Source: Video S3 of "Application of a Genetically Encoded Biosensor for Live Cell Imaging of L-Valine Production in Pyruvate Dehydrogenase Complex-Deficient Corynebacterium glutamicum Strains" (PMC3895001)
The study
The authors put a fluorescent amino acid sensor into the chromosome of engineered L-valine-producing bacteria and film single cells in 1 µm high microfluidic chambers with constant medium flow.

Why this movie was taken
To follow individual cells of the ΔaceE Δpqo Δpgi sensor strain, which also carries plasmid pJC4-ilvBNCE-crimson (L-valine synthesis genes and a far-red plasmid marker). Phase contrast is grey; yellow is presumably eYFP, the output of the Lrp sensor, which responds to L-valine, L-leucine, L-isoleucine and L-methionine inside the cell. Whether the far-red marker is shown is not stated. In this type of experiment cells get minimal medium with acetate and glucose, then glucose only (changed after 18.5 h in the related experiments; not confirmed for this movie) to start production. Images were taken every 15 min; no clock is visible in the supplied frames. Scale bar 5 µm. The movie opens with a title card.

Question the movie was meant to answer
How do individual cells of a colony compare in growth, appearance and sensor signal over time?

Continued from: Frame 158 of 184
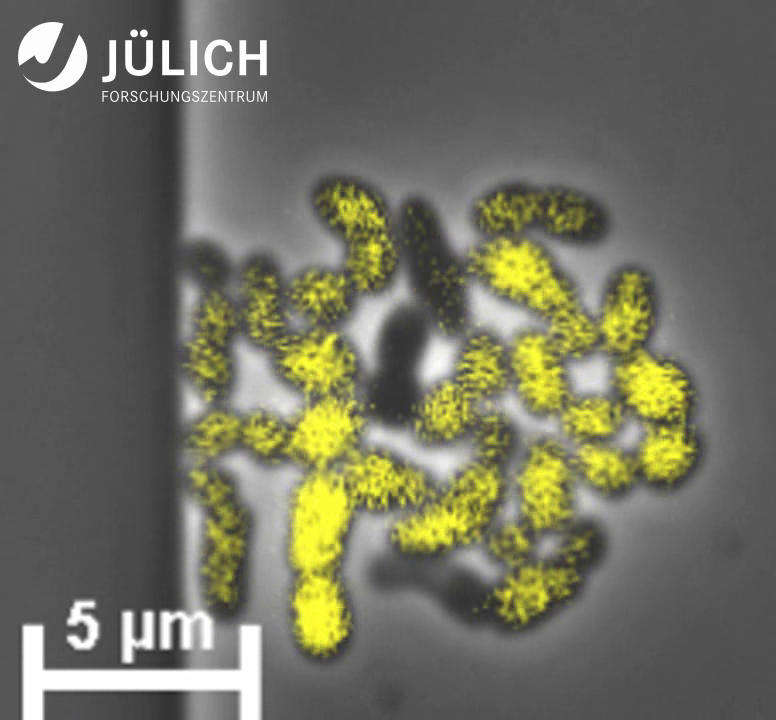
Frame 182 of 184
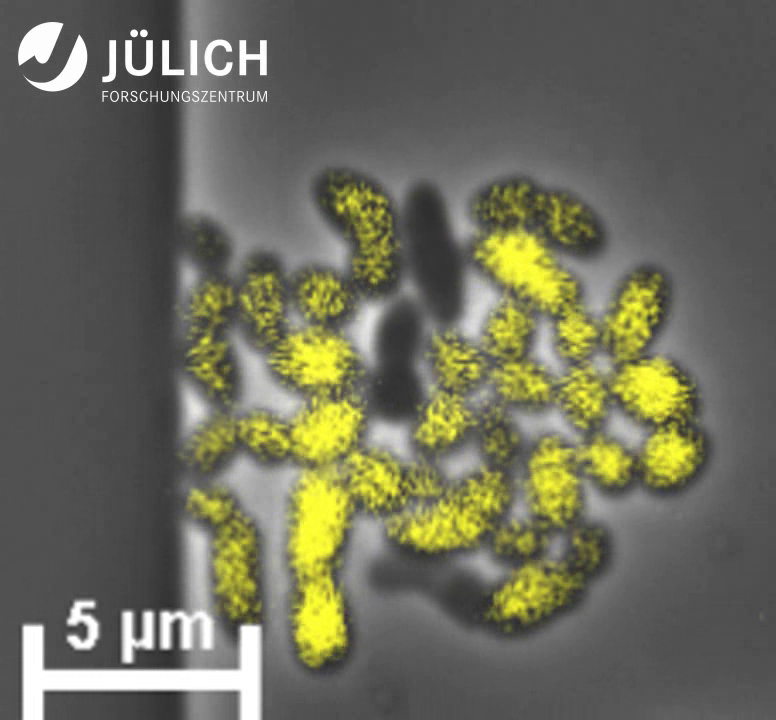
The colony ends largely in stasis, still finishing occasional divisions without appreciable new biomass; total cell area is flat over these 3 h. The rod right of centre keeps its length, kinks and then parts into two short cells at a sharp angle, while its small neighbour swings round with it. The top-right rod, already slightly bent, folds further at its middle and has probably divided; the lower wall rod also stays hooked near one end. These fit old septa snapping, as before. The rod right of centre dims as it kinks, and both daughters stay weaker than it was; since division cannot dilute eYFP, they may have tilted or lost some signal.

The failing top rod loses its last eYFP early, then stays smooth, phase-dark and similar in size, so it does not collapse or lyse. It, the narrow-waisted rod and the bottom rod show neither regrowth nor recovery of eYFP, suggesting lasting loss of function, though viability is untested.

Elsewhere eYFP holds its plateau and cell-to-cell ranking, with the brightest pair still leading at the display ceiling. Stable eYFP could persist after valine synthesis slows, so this plateau does not prove continuing production.

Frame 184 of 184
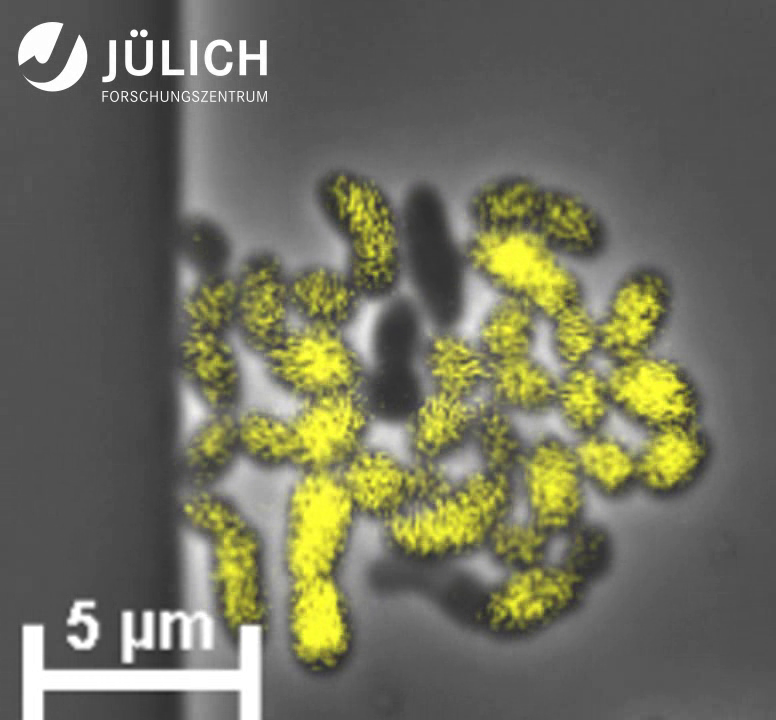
The colony ends in stasis: no cell clearly grows, divides or lyses in the single new image that closes the movie, and the living arrangement of short rods is unchanged. One 15-min interval is too short to exclude slow change, but it continues the flat cell area seen before. The small daughter beside the lower-right rod looks dimmer in this image, but it was about this dim through the preceding images too, so I do not count it as new loss of eYFP.

The three phase-dark rods without eYFP still show no recovery, and the small upper wall cell remains nearly dark. The bottom rod is paler than the other two, above all at its narrow end, which fits partial loss of cytoplasm better than quenching alone, although it could also be tilted out of focus.

Overall, related cells under the same flow shared the switch from growth to sensor induction, but differed in timing, final eYFP, late division and survival. Stable eYFP records past Lrp activation, so this final ranking cannot by itself rank current valine production.

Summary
This strain lacks PDHC and Pqo, so it needs acetate to make acetyl-CoA. Without acetate, glucose-derived pyruvate can be diverted into valine; PDHC-deficient strains on glucose alone stop growing but still form valine (PMC4625470). Lrp senses valine and related amino acids and drives eYFP. The movie has no clock. Each image fills two frames, so times assume 15 min per image pair and exclude title cards.

In the growth phase (frames 28–62, 18 images, about 4 h), two rods became thirteen with no visible eYFP induction, through unequal, snapping divisions; area growth was already slowing before the production card (frame 63). Little time seems to have passed behind that card. Growth then slowed further, and by frame 96 (about 2.5 h after production images begin at frame 76) nearly every cell showed eYFP, unevenly. Signal rose steeply until about frame 116 (5 h), more slowly until about frame 142 (8 h), then levelled off or dipped slightly.

Meanwhile one induced rod lysed (frames 116–118), and others lost eYFP but stayed at least partly phase-dark. Late divisions made many short cells with little new biomass. By frame 184 (about 13.5 h) the colony was static. The medium change is inferred, not shown.

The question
The movie answers the question partly. Related cells share a shift from growth without visible signal (frames 28–62) to slow growth with eYFP (frame 96), but vary around it. The lower-left rod induced first and its lineage stayed brightest, while rods at the wall and top right lagged and remained weaker (frames 96, 140, 184). Cells also differed in length, division timing and survival: one lysed (frames 116–118), and three lost eYFP without lysing (between frames 98 and 160).

This is one colony. The brightest cells reach the display ceiling by about frame 120, so their later comparison is limited, and stable eYFP reports past amino acid sensing rather than current valine production. Plasmid content is not visible, since no far-red signal is evident.

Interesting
First, cells kept dividing without matching growth (frames 128–182). Septa may be completed using existing precursors when acetyl-CoA is short. Short cells also appear late in the authors' related movie of the deletion strain, so the plasmid may not be needed for this. I am fairly sure of the shortening, less of the cause. Labelling new wall with fluorescent D-amino acids and tracking DivIVA and FtsZ would test it.

Second, eYFP disappeared at different speeds: with density in the lysed rod, within one 15-min interval in the bottom rod (frames 128–130), over about 1 h in the top rod (frames 150–158), and over several hours in the narrow-waisted rod. The small upper wall cell is also nearly dark at frame 184. This suggests several routes to failure: rupture, leakage, acid quenching or proteolysis. The narrow half of the bottom rod pales afterwards, which favours leakage there. I am confident of the different speeds, not the mechanisms. Propidium iodide, a pH sensor and acetate re-feeding would separate them.

Third, brightness differed along undivided-looking rods (frames 96–116), and daughters then differed. Sealed septa may let sisters' expression diverge before snapping. I am moderately sure, as tilt could contribute. Membrane staining plus FRAP would test for closed compartments.

